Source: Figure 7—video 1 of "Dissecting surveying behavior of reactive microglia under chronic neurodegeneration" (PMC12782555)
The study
The authors film microglia in acute cerebral cortical slices (about 20 µm thick) from adult mice infected with the prion strain SSLOW and from non-infected mice, and track how the cells move and contact neurons. The mice are Cx3cr1/EGFP (EGFP replaces part of the Cx3cr1 gene), so all myeloid cells, including microglia, are EGFP-positive.

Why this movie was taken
It belongs to the calcium imaging part. The slice is from an infected mouse; the video caption says advanced disease, although the Figure 7 legend says early clinical. Green is EGFP (myeloid cells); blue is Hoechst (nuclei; the caption says neuronal nuclei); red is Calbryte-590, a dye that brightens when intracellular calcium rises. Single panel, 10X objective, slices imaged as stacks of 10 planes 2 µm apart, one time point every 5 min for 3 h. No clock is printed. Scale bar 50 µm. The file has more distinct frames than 3 h at 5 min would give, and its first and last frames look different, so it may join several clips or fields; this is unsure.

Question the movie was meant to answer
Where and when does calcium signal appear in the EGFP-positive cells, and is it related to how these cells move?

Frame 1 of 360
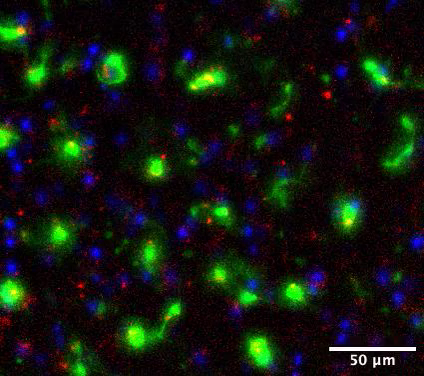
The subject is the cortex of a prion-infected mouse, where microglia, the brain's resident macrophages, live among neurons. In healthy cortex, microglial cell bodies stay largely in place while fine, branched processes survey the surroundings. Purine receptors sense nucleotides released by stressed neurons, and some, such as P2Y6, release calcium from internal stores. Calcium can then act on actin and myosin to drive shape change, contraction or engulfment. The experiment asks whether calcium rises in these cells, where in the cell, and whether the rises accompany movement.

The microglia already look reactive: most EGFP-positive cells are compact, rounded or elongated bodies with few visible branches, although 10X optics would miss the finest ones. A few are stretched, and one body joins a smaller swelling through a thin neck, either one elongated cell or two in contact. One cell forms a ring around a dim interior containing Hoechst and Calbryte signal, possibly a wrapped neuron or a large vacuole. Several others abut nuclei.

Calbryte signal is patchy, concentrated in small spots within many EGFP-positive bodies and also present outside them. These could mark local calcium elevations, but dye trapped in organelles or autofluorescent lysosomes could look similar; only change over time can separate them.

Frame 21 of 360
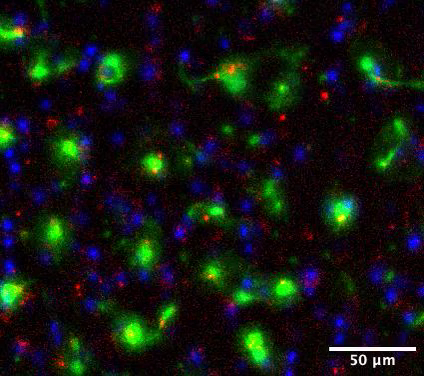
One microglial cell has begun translocating its body rather than only surveying with its processes. The compact cell in the upper middle shifts roughly 15 µm past nuclei that hold their relative positions, so slice drift cannot explain it. It leaves a thin tail toward its former site and a faint EGFP-positive extension reaches the other way, as expected if actin protrudes in front while myosin contraction pulls up the rear. If each of the two visible image changes is one 5 min step, this took about 10 min.

Its Calbryte signal now concentrates along one upper edge and where the tail joins the body. Local calcium could be promoting rear contraction, but dye-filled organelles carried along would look alike.

The neighbouring slender cell broadens, and the crescent-shaped cell fills in between its ends, probably spreading thin sheets. The neck noted earlier dims but stays continuous, which keeps one elongated cell as the simpler reading, though two touching cells are possible. Most other microglia, including the ring, stay in place and keep their Calbryte spots.

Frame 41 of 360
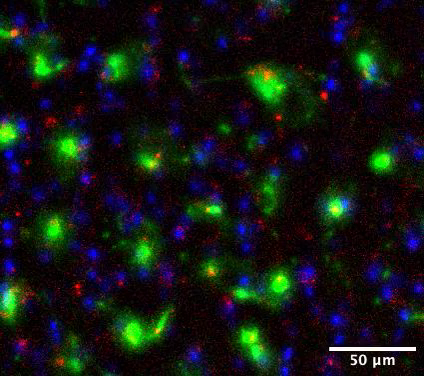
The moving microglia keeps crawling: its body advances another 20 µm or so in about 10 min, faster in the second half, while nuclei and Calbryte spots outside cells stay nearly fixed. Its rear tail thins but remains anchored, and a broad, faint EGFP-positive veil spreads ahead, probably an actin-driven sheet. The "neighbouring slender cell" I described has merged into this outline, so it may have been the front of the same cell, or a second cell now overlapped.

Its Calbryte patch stays along the upper rear edge and travels with the body. Such persistence suggests either sustained local calcium or dye-laden organelles or autofluorescent lysosomes, rather than brief signalling.

The crescent-shaped cell does the opposite, pulling in its ends and rounding up, probably by actomyosin contraction. No obvious Calbryte rise accompanies this, though 5 min sampling could miss a transient. The upper-right cell also retracts its long process. The ring cell opens and fills in toward adjacent nuclei, so its enclosure was dynamic.

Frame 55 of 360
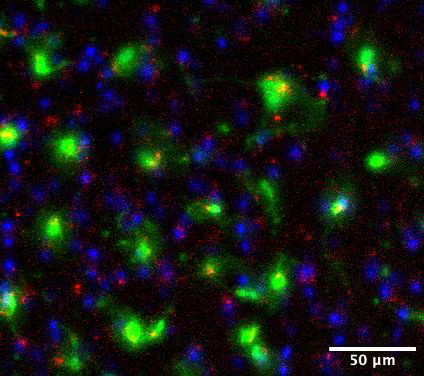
The travelling microglia slows: its body advances only about 5 µm in what is probably one 5 min step, while its thin sheet spreads further ahead and the rear tail fades. Protrusion and body advance therefore look partly uncoupled, as when actin extends the front before contraction pulls the body forward. The sheet now reaches a nucleus that sits about 4 µm closer to the cell. That nucleus had already crept a similar distance the same way before the sheet arrived, so local tissue deformation explains its shift better than pulling by the microglia.

Its Calbryte signal is no longer mainly a rear-edge patch; a small spot remains there and a brighter one lies on the side facing the sheet. This weakens my link to rear contraction, and either shifting local calcium or transported dye-filled organelles could explain it.

A nearly stationary cell at the left edge brightens in Calbryte by about a third while its EGFP stays level, a possible calcium rise without translocation. Elsewhere, a central cell stretches into a slender strip, and the process in the lower-left pair shortens and thickens while keeping its Calbryte spot.

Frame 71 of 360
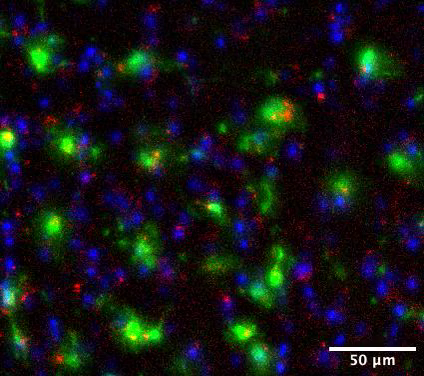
The travelling microglia catches up with its front: its body advances roughly 12 µm in about 10 min and rounds up as the broad sheet collapses, leaving only a faint EGFP-positive remnant at the rear. This fits protrusion followed by actomyosin contraction. The nucleus it had reached does not spring back once the sheet withdraws, and most of its shift follows general drift, so my pulling idea now looks weak.

Its Calbryte signal clusters on the side where the sheet had been. A nearly stationary Calbryte spot that lay ahead of the body is now overlapped by it, so some signal "inside" microglia may be outside material that they crawl over or engulf.

At the right, a compact cell moves about 13 µm with little Calbryte signal, while the left-edge cell stays bright without travelling. Detectable Calbryte and locomotion therefore separate, though brief transients could be missed. Below the traveller, another microglia slides about 10 µm off a nucleus that stays behind, showing that close cell-body contacts can be temporary.

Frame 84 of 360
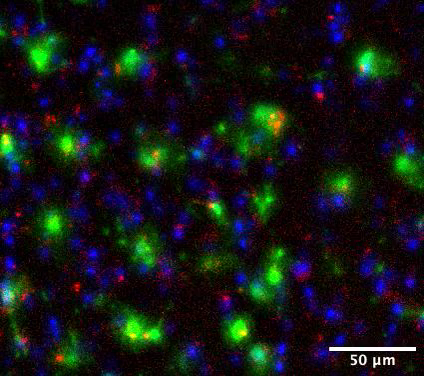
The traveller turns within what is probably one 5 min step: its body shifts about 5 µm back past a nearly fixed background of nuclei, toward an EGFP-positive lobe that wraps a nucleus below it, and its last faint veil on the far side withdraws. The lobe lies where its sheet had reached, so it may be a remaining part of the traveller's own front rather than a second cell. Its protrusions evidently do not commit it to one course, and it probably resets polarity by withdrawing old actin-rich edges. The Calbryte cluster keeps to the same flank and extends along it, although this flank no longer faces the direction of travel. Calbryte therefore does not mark a consistent front or rear, which fits carried dye-filled organelles at least as well as a guidance signal.

The microglia to its left moves about 4 µm away from an adjoining nucleus while its long, faint process largely disappears, consistent with retraction. The slender central cell shortens and sprouts several blunt lobes with almost no Calbryte, so it can reshape without a calcium rise detectable at this sampling. Most other microglia hold position.

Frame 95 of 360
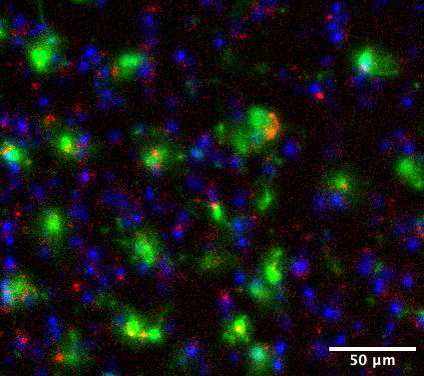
The microglia rebalance protrusion against retraction within what is probably one 5 min step. The traveller backs up another 4 µm or so toward the lobe below it, while its Calbryte signal condenses into a crescent along the flank now trailing. A local calcium rise there could support rear contraction, but the same flank carried signal before the turn, so transported dye-filled organelles remain as likely.

At the lower left, a cell loses its roughly 25 µm process as its EGFP-positive body broadens beside the nucleus, consistent with retraction. A Calbryte spot stays near the former tip, so it probably belonged to neighbouring material. The slender central cell withdraws its blunt lobes, while a round cell near the bottom sprouts them and its Calbryte spot shifts centrally. These lobes look like short-lived probes.

The left-edge cell, bright but nearly stationary earlier, now moves about 6 µm inward as its central Calbryte fades and the remaining signal sits at its rear. Calcium could precede movement here, but one case cannot establish that.

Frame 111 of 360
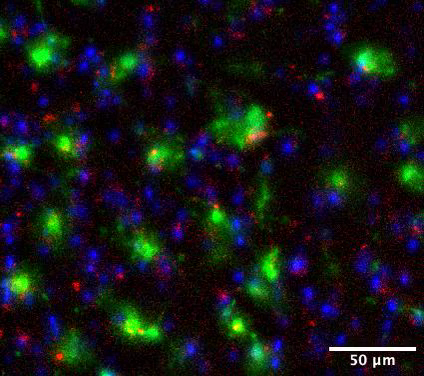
The traveller has nearly stopped advancing, but its interior and front are still reorganising. Its body shifts only about 3 µm in what is probably 10 min, yet the Calbryte cluster slides roughly 10 µm around its flank to the underside and dims in the second half. One Calbryte spot stays almost fixed and is left outside the retreating EGFP edge. This suggests that part of the earlier "crescent" was external material the cell had overlapped without engulfing it. The rest could be shifting calcium or relocated dye-filled organelles. The lobe below brightens and fills in as a broad sheet continuous with the body, which favours a part of the traveller over a second cell.

The round cell near the bottom replaces its blunt lobes with two opposed extensions, late in the interval. One reaches toward a Calbryte-positive nucleus, the other toward a second microglia, so some probes may mature into directed contacts. Its central Calbryte spot was present beforehand and barely changes. The slender central cell stretches into a thin strip without detectable Calbryte. The left-edge cell creeps further inward, its remaining signal still at the rear.

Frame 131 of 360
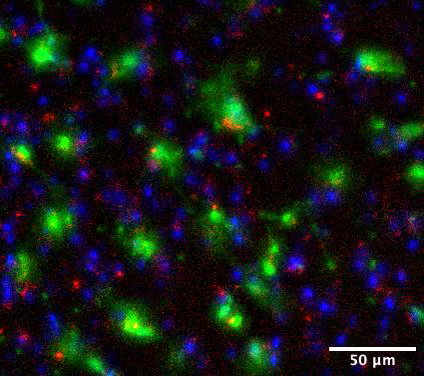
The traveller has repolarised: over probably 10 min its body pulls back about 12 µm while nuclei barely move, mostly in the second half. A broad, faint EGFP-positive sheet now spreads ahead of it, probably driven by actin. The lobe around the nucleus below empties as the body leaves, its EGFP falling by more than half, and no separate cell remains there, so it was most likely the traveller's own. The Calbryte cluster condenses along the underside, now the rear. That placement could again suit calcium-assisted contraction, but the cluster was there before the fast move, so carried organelles remain plausible. The fixed Calbryte spot now stands well clear, supporting my view that it was external.

The slender central cell probably moves its contents along a thin process: the strip shrinks as a small EGFP-positive body appears about 20 µm away, then disappears as that body persists. A second cell entering focus could look similar. The new body carries a weak Calbryte spot.

The round cell near the bottom withdraws its extension toward the second microglia but thickens the one toward the Calbryte-positive nucleus, so contacts are kept selectively. A lower-left cell shifts about 10 µm as its Calbryte fades.

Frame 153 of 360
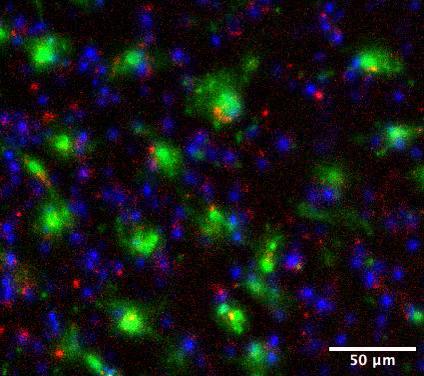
The small EGFP-positive body that appeared beside the slender central cell keeps migrating: within probably 10 min it first spreads and dims, then stretches into a strip about 40 µm long, curving beneath a nearly stationary pair of nuclei. Such elongation probably lets a microglia squeeze between neurons. Its weak Calbryte spot is lost as it stretches, so detectable calcium signal does not accompany this move, although thinning could dilute it.

The left-edge cell elongates and travels about 12 µm toward a neighbouring microglia. Its Calbryte signal, which I placed at the rear, now runs into the leading end, so the rear pattern does not hold for this cell.

The traveller's body slows to about 5 µm while its sheet fans out, again decoupling protrusion from body advance. Its Calbryte cluster persists but shifts along the underside to one flank, still consistent with carried organelles. The small EGFP-positive body now exposed beside a nucleus behind it lay against that same nucleus before the traveller covered it, so it is probably part of another cell rather than shed tail.

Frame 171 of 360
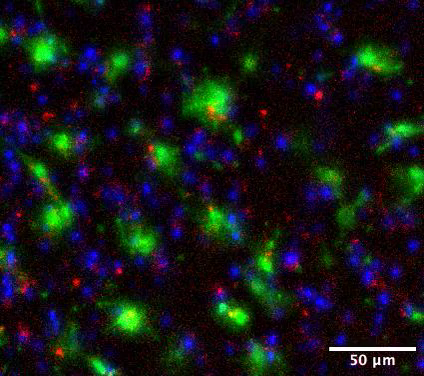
The traveller now draws its body into the sheet it had fanned out. EGFP fills the former veil as the body shifts roughly 6 µm, mostly late in what is probably 10 min, consistent with contraction following protrusion. Its Calbryte cluster stays along the underside and moves only part of that distance, still compatible with carried organelles. A faint bridge to a small EGFP-positive body above it disappears, probably a retracted contact.

At the right, the curved strip gathers into a compact body with a short branch reaching a nucleus, also late. The thinning thus looks like a temporary shape for passage. No clear Calbryte signal returns as it compacts, so dilution alone is a poor explanation for its absence.

An upper-left microglia slides about 8 µm off a nucleus that keeps its Calbryte rim. That signal probably belongs largely to the contacted cell, perhaps a neuron. The left-edge cell stretches until its Calbryte-bearing front meets its neighbour.

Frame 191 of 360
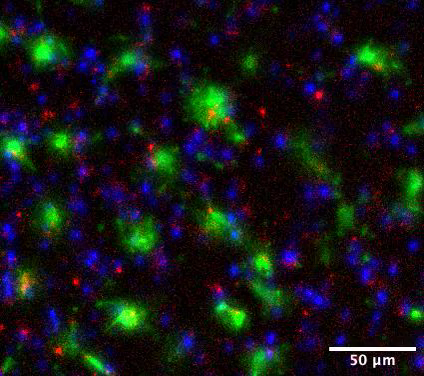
The left-edge microglia breaks off its contact and reverses. It first keeps a thin process along its neighbour, then pulls its body back about 17 µm in what is probably one 5 min step, leaving a short tail. Its Calbryte signal stays on the same side, so the former front is now the rear. It evidently does not encode direction, which favours carried organelles, although calcium-assisted rear contraction is still possible.

The upper-left microglia, probably the one that slid off the Calbryte-rimmed nucleus, spreads back over it, so contacts can be renewed. At the lower left, EGFP-positive cytoplasm gathers over Calbryte signal beside a nucleus, and that signal brightens by about half while a nearby Calbryte spot stays level. Calcium may be rising on contact, in the microglia or in the covered cell; Calbryte brought in by the arriving body is an alternative.

The traveller rounds up and a bridge joins it to the small EGFP-positive body behind it, probably a new contact. At the right, a microglia stretches into a 35 µm strip with only weak Calbryte as its neighbour withdraws its branch from a nucleus.

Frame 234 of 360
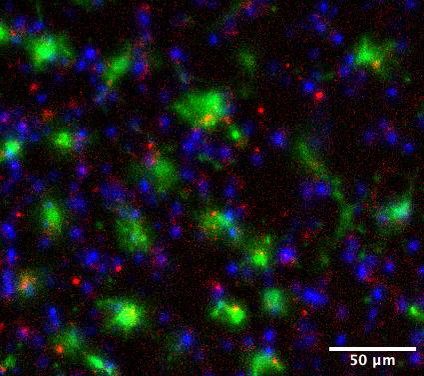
The microglia redistribute among neurons, trading old contacts for new ones. At the right edge, one cell pulls its elongated body about 20 µm onto a cluster of nuclei, mainly in the first half of what is probably 20 min. It extends a branched process as it arrives, then withdraws much of it and compacts over them. Little Calbryte signal accompanies this move, though contact alone does not show engulfment.

The upper-left microglia slips off its nucleus again, so that renewed contact was brief. Another cell, left of centre, shifts about 8 µm from a Calbryte-positive nucleus whose signal stays behind and so is probably not microglial.

The traveller stays almost in place and fans a broad sheet away from the small body behind it, and the bridge between them is no longer resolved. Its Calbryte cluster stays on the underside, neither in the new front nor directly behind it, which again favours carried organelles over a polarity cue.

Farther down, a strip detaches from the microglia above and rounds up without clear Calbryte. The small branched cell at the right extends several thin processes, then partly withdraws them, while its body barely moves: process surveying persists alongside locomotion. The strip above reaches it, and the two outlines join.

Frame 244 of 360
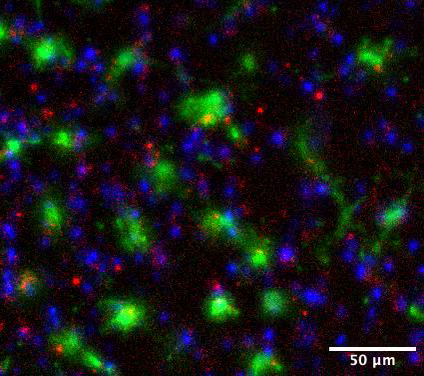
The microglia are turning slender contacts into body movement and opening new ones, all within what is probably one 5 min step. Near the bottom, a cell pulls its body about 8 µm toward the Calbryte-positive nucleus beside it, leaving a small lobe at its former site. This is probably the cell that earlier kept an extension to that nucleus, so the process may have anchored to the neuron before contraction drew the body in. The Calbryte spot on its upper edge loses its distinct shape, and a weak one stays near the trailing lobe. No new rise is evident, though a brief one could be missed.

The left-edge cell sends a process about 12 µm toward a different, nearer neighbour than the one it had left, so it is sampling a new partner rather than resuming the old contact. The branched cell at the lower end of the right-hand strip sprouts a side branch with little Calbryte, and the right-edge cell narrows its body as thin processes extend. EGFP also strengthens between two central cells, by bridging or overlap. The traveller draws its sheet in slightly while its Calbryte cluster stays put.

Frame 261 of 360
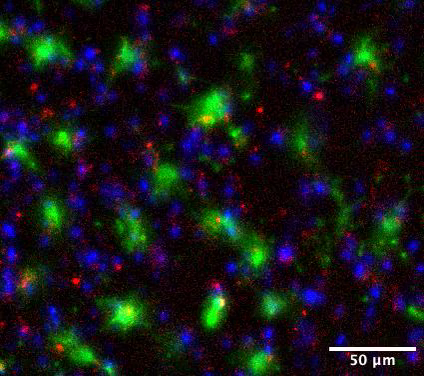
The microglia keep re-choosing their contacts, with several reversals in probably 10 min. The upper-left cell slips about 5 µm off its nucleus as faint EGFP reaches nuclei below, then returns and spreads against the first one. The contact is therefore reversible, perhaps held by weak adhesion or renewed by a local cue. The left-edge cell gives up its reach toward its nearer neighbour and sends out a new process at a steep angle to it, along the line of its older contact. Its Calbryte signal stays on the opposite side but about doubles while EGFP barely changes, a candidate calcium rise, though the cell sits at the border of the field.

The bottom cell absorbs its trailing lobe and elongates while staying against the Calbryte-positive nucleus. A bright Calbryte spot now sits at that contact end and persists across both steps. It could be a local calcium rise, or the lobe's weak spot carried in and concentrated.

The traveller draws in its sheet, leaving a thin spike, with Calbryte still underneath. The long right-hand strip fades in the middle, mostly late, by thinning, separating or leaving focus. The right-edge cell spreads off its nucleus with little Calbryte.

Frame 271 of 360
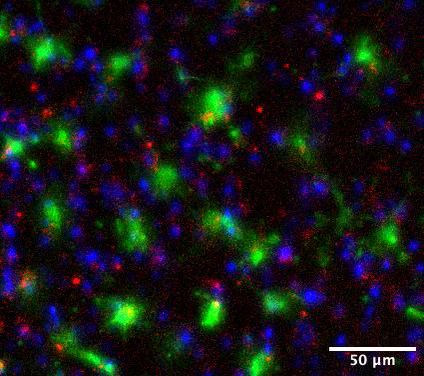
The microglia swap one set of contacts for another, all within what is probably one 5 min step. The left-edge cell withdraws the process it had just sent out, leaving a small EGFP-positive fragment or unresolved tether, and reaches back toward its neighbour. Its Calbryte stays on the far side throughout, so that signal does not follow its choice of direction.

The upper-left cell slips about 7 µm off its nucleus yet again, and the Calbryte rim stays with the nucleus, further support that it belongs to the contacted cell. At the lower left, a microglia stretches into a strip ending on a nucleus while a Calbryte spot stays behind, so the spot is probably external or in an overlapping cell.

The traveller loses its spike and sheet and rounds up, its Calbryte cluster still underneath. The bottom cell shortens and sprouts a lobe, keeping its bright contact-end spot; such persistence fits concentrated organelles better than a brief calcium transient, though sustained elevation remains possible.

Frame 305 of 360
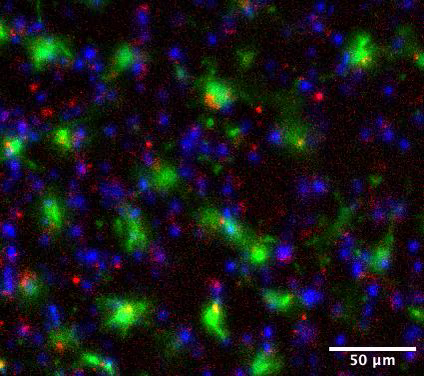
The microglia keep their adhesive contacts while swinging their free ends around them, over probably 15 min. The bottom cell stays against the Calbryte-positive nucleus, rounds up beside it with a curved lobe, withdraws the lobe, then sends a tapered tail toward a different nucleus. Its contact-end Calbryte spot pales during compaction and stands out again at the end, so calcium could be fluctuating, though overlap with Hoechst could mask the spot.

At the right, the upper part of the long strip gathers into a compact body beside a nucleus, and its Calbryte spot roughly doubles by about 10 min, then starts to fade. EGFP there stays level and Calbryte spots outside cells do not change, so this is a strong candidate for a local calcium rise. A faint EGFP-positive veil then spreads from this cell toward the traveller, which reaches out thinly to meet it.

The traveller retreats about 6 µm, leaving a small EGFP-positive remnant behind, with its Calbryte on the flank now trailing. The right-edge cell slides about 15 µm over nuclei, mostly late, with little Calbryte. The left-edge cell's neighbour also gains Calbryte late while barely moving. The lower-left strip parts late, and the Calbryte spot again stays behind.

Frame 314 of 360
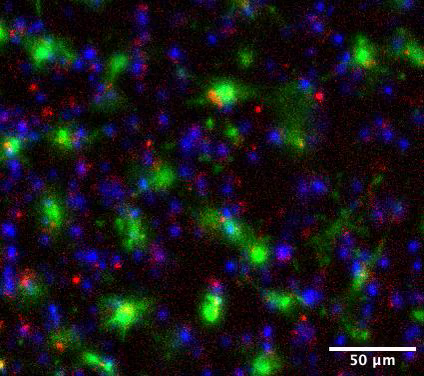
The right-edge microglia threads between neurons, all within what is probably one 5 min step: its body moves about 15 µm and narrows against a nucleus, leaving a thin tail at its former site. A faint EGFP-positive strand and a new patch appear roughly 30 µm beyond, possibly its leading end or a second cell entering focus. The Calbryte signal it now overlaps lay beside that nucleus beforehand, so it need not be microglial calcium.

The veil between the traveller and the compacted strip cell nearly doubles in EGFP and now spans about 40 µm. It runs smoothly into the strip cell, with only a faint link to the traveller, so it is best read as the strip cell's own sheet. That cell's Calbryte spot is already fading, so its candidate calcium rise preceded most of the spreading. The traveller's body shifts about 4 µm and extends tapered processes on two sides, while its Calbryte cluster barely moves and stays at the trailing flank.

The bottom cell withdraws its tail and rounds up, keeping its neuronal contact as its Calbryte spot pales. The left-edge cell's neighbour loses some Calbryte without moving, which favours a transient rise there, though focus could contribute. The upper-left cell slips off its nucleus again.

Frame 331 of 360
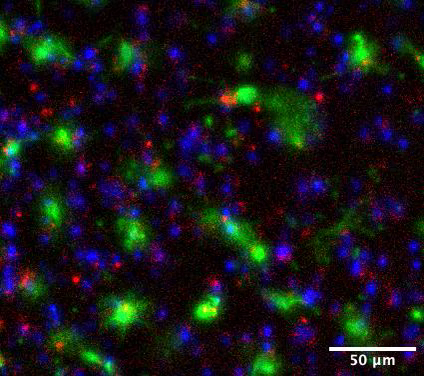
The microglia turn contacts made earlier into body translocation, over probably 10 min. The right-edge cell moves its body about 30 µm in two large steps, leaving the nuclei it was squeezed between and rounding up where the distant EGFP patch lay. That supports reading the patch as its leading end: a thin process probably passed first and the contents flowed after. The Calbryte signal it overlapped stays with those nuclei, so it was largely not microglial.

The traveller advances about 12 µm toward the broad sheet and condenses as a thin tail persists. Its Calbryte cluster moves only about 8 µm and now protrudes behind the EGFP-bright body. Lagging cargo, such as dye-filled organelles, fits well, though the cluster is also brighter than before it set out, so calcium-assisted rear contraction remains possible. The sheet ahead strengthens, and the dark gap between it and the traveller closes. The strip cell's fading Calbryte spot stays fixed at the sheet's far end, so at least that end belongs to the neighbour; the near end could include the traveller's front.

The bottom cell rounds up off its nucleus, then regains contact with a lobe. Its Calbryte condenses into a brighter spot while its total changes by only about 15%, so compaction may explain this better than a calcium rise. The upper-left cell returns to its nucleus.

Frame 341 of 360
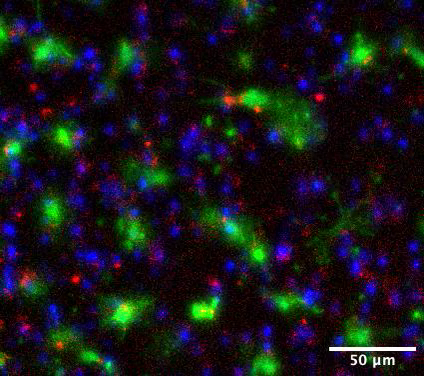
The traveller presses its body into the broad sheet ahead within what is probably one 5 min step. The EGFP-bright body moves about 5 µm, elongates and becomes more continuous with the sheet. A single EGFP label cannot separate a front of its own from overlap with the strip cell, whose Calbryte spot still marks the sheet's far end; both cells probably contribute.

The traveller's Calbryte cluster stays almost fixed in line with the thin tail and sends only a short, weak extension toward the body. A second spot at the body's rear edge is the stationary Calbryte spot that lay outside the cell all along and is now overlapped again. Calcium diffusing freely would not readily stay behind a moving body like this, so discrete organelles or external material held on the tail fit better.

The bottom cell's body edges away from its Calbryte-positive nucleus, but a narrow arm keeps the contact, and its Calbryte persists as a streak rather than a new flash. The upper-left cell sends a process about 20 µm to the nuclei below while staying against its first nucleus, so it can sample two sites at once. The left-edge cell withdraws much of its reach toward its neighbour without a clear Calbryte rise.

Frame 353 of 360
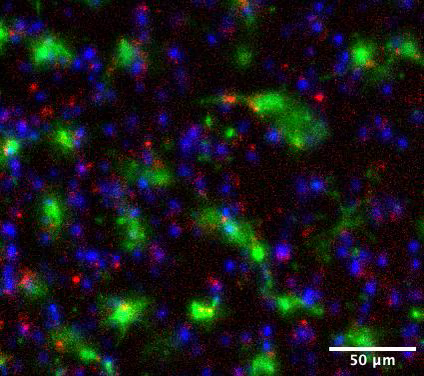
The traveller continues to press into the sheet: within what is probably one 5 min step, the EGFP-bright body moves about 9 µm and merges smoothly with a fuller sheet, with cytoplasm probably pushed forward by contraction at the rear. The merged outline still holds the strip cell's faint Calbryte spot at its far end, so it probably joins two touching or overlapping cells. About half of the traveller's Calbryte cluster stays fixed on a thin but continuous EGFP tail. A weaker arc appears at the body's rear edge, where it runs into the stationary external spot, so how much signal moved forward is uncertain. Discrete cargo left along the tail, or external material the tail passes over, fits better than a shared calcium wave.

Among the central cells, a thin EGFP-positive process now spans about 20 to 25 µm to the microglia below, either a new contact or a thickened existing tether, with little Calbryte. The upper-left cell withdraws most of its reach to the lower nuclei but keeps its first contact, so that sampling was brief. At the upper right, a microglia spreads a faint veil while its Calbryte shifts to that edge; the bottom cell keeps its arm and streak unchanged.

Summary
Microglia in this prion-infected cortex move whole bodies among neurons rather than surveying only with fine processes. The film is one field: 36 distinct images, each held for ten frames, which matches one per 5 min for 3 h. One traveller ended up about 45 µm from its start by 35 min, turned back near 40 min (frame 84), came back to within about 15 to 20 µm of its start by 85 to 95 min, paused for about 45 min, then moved about 30 µm again in the last 30 min. It ended merged with a broad sheet (frame 353) that first spread from a neighbouring cell, so the joined outline probably holds two cells. Protrusion often preceded body movement, consistent with actin-driven spreading and then myosin contraction, though neither was imaged. Other cells thinned into strips, swung free ends around a kept contact, or repeatedly left and regained one nucleus. In the companion film of a non-infected slice, branched microglia kept their bodies nearly still: a median step of about 0.2 µm per 5 min against 0.8 µm here, with essentially no 30 min displacements above 10 µm against roughly one in nine. This fits a disease effect, but compares only one slice of each.

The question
Partly answered. Calbryte appeared as small patches within many EGFP-positive bodies, and beside nuclei and outside microglia. Many patches lasted for tens of minutes. Candidate rises above steady reference spots occurred in the left-edge cell (frames 41 to 71), beside a nucleus as a lower-left cell covered it (frame 191) and in the strip cell (frames 281 to 301). The bottom cell's bright spots mainly condensed with little change in total. Across all tracked cells, Calbryte and the next step's displacement were almost unrelated (rank correlation 0.04 for mean signal, 0.10 for the brightest part). The traveller's cluster was dimmest during its pause and brightened as it set out again, but was brightest while it turned slowly (frames 91 to 101), and it lay at front, flank or rear at different times. Steps of 5 min miss brief transients. Lysosomal granules in Cx3cr1-GFP microglia autofluoresce in this same orange-red range (PMC8973892), so persistent spots need not be calcium, and a calcium role is neither shown nor excluded.

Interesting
1. The traveller went out, came part of the way back, paused and set out again. It may be shuttling between competing cues or following a permissive path. The movement is clear; the cause is a guess, from one cell. Longer tracking with P2Y6 or P2Y12 blockers, scored for path reuse, would test it.

2. In two cells a candidate calcium rise came before a change in motion: the left-edge cell brightened while still, then moved (frames 51 to 91), and the strip cell's Calbryte spot doubled before its sheet spread (frames 281 to 311). Two cases cannot establish order or cause, and the left-edge cell is cut by the field border. Faster imaging with a genetic calcium reporter in microglia, plus an unstained autofluorescence control, would test it.

3. Calbryte rims stayed with certain nuclei while microglia came and went, and one such signal rose by about half when a microglia covered it (frame 191). These may be stressed neurons with raised calcium that attract contact. I am fairly confident the rims are not microglial, but not that they attract. Neuronal calcium reporters, and contact rates at Calbryte-positive versus negative neurons, would test this.

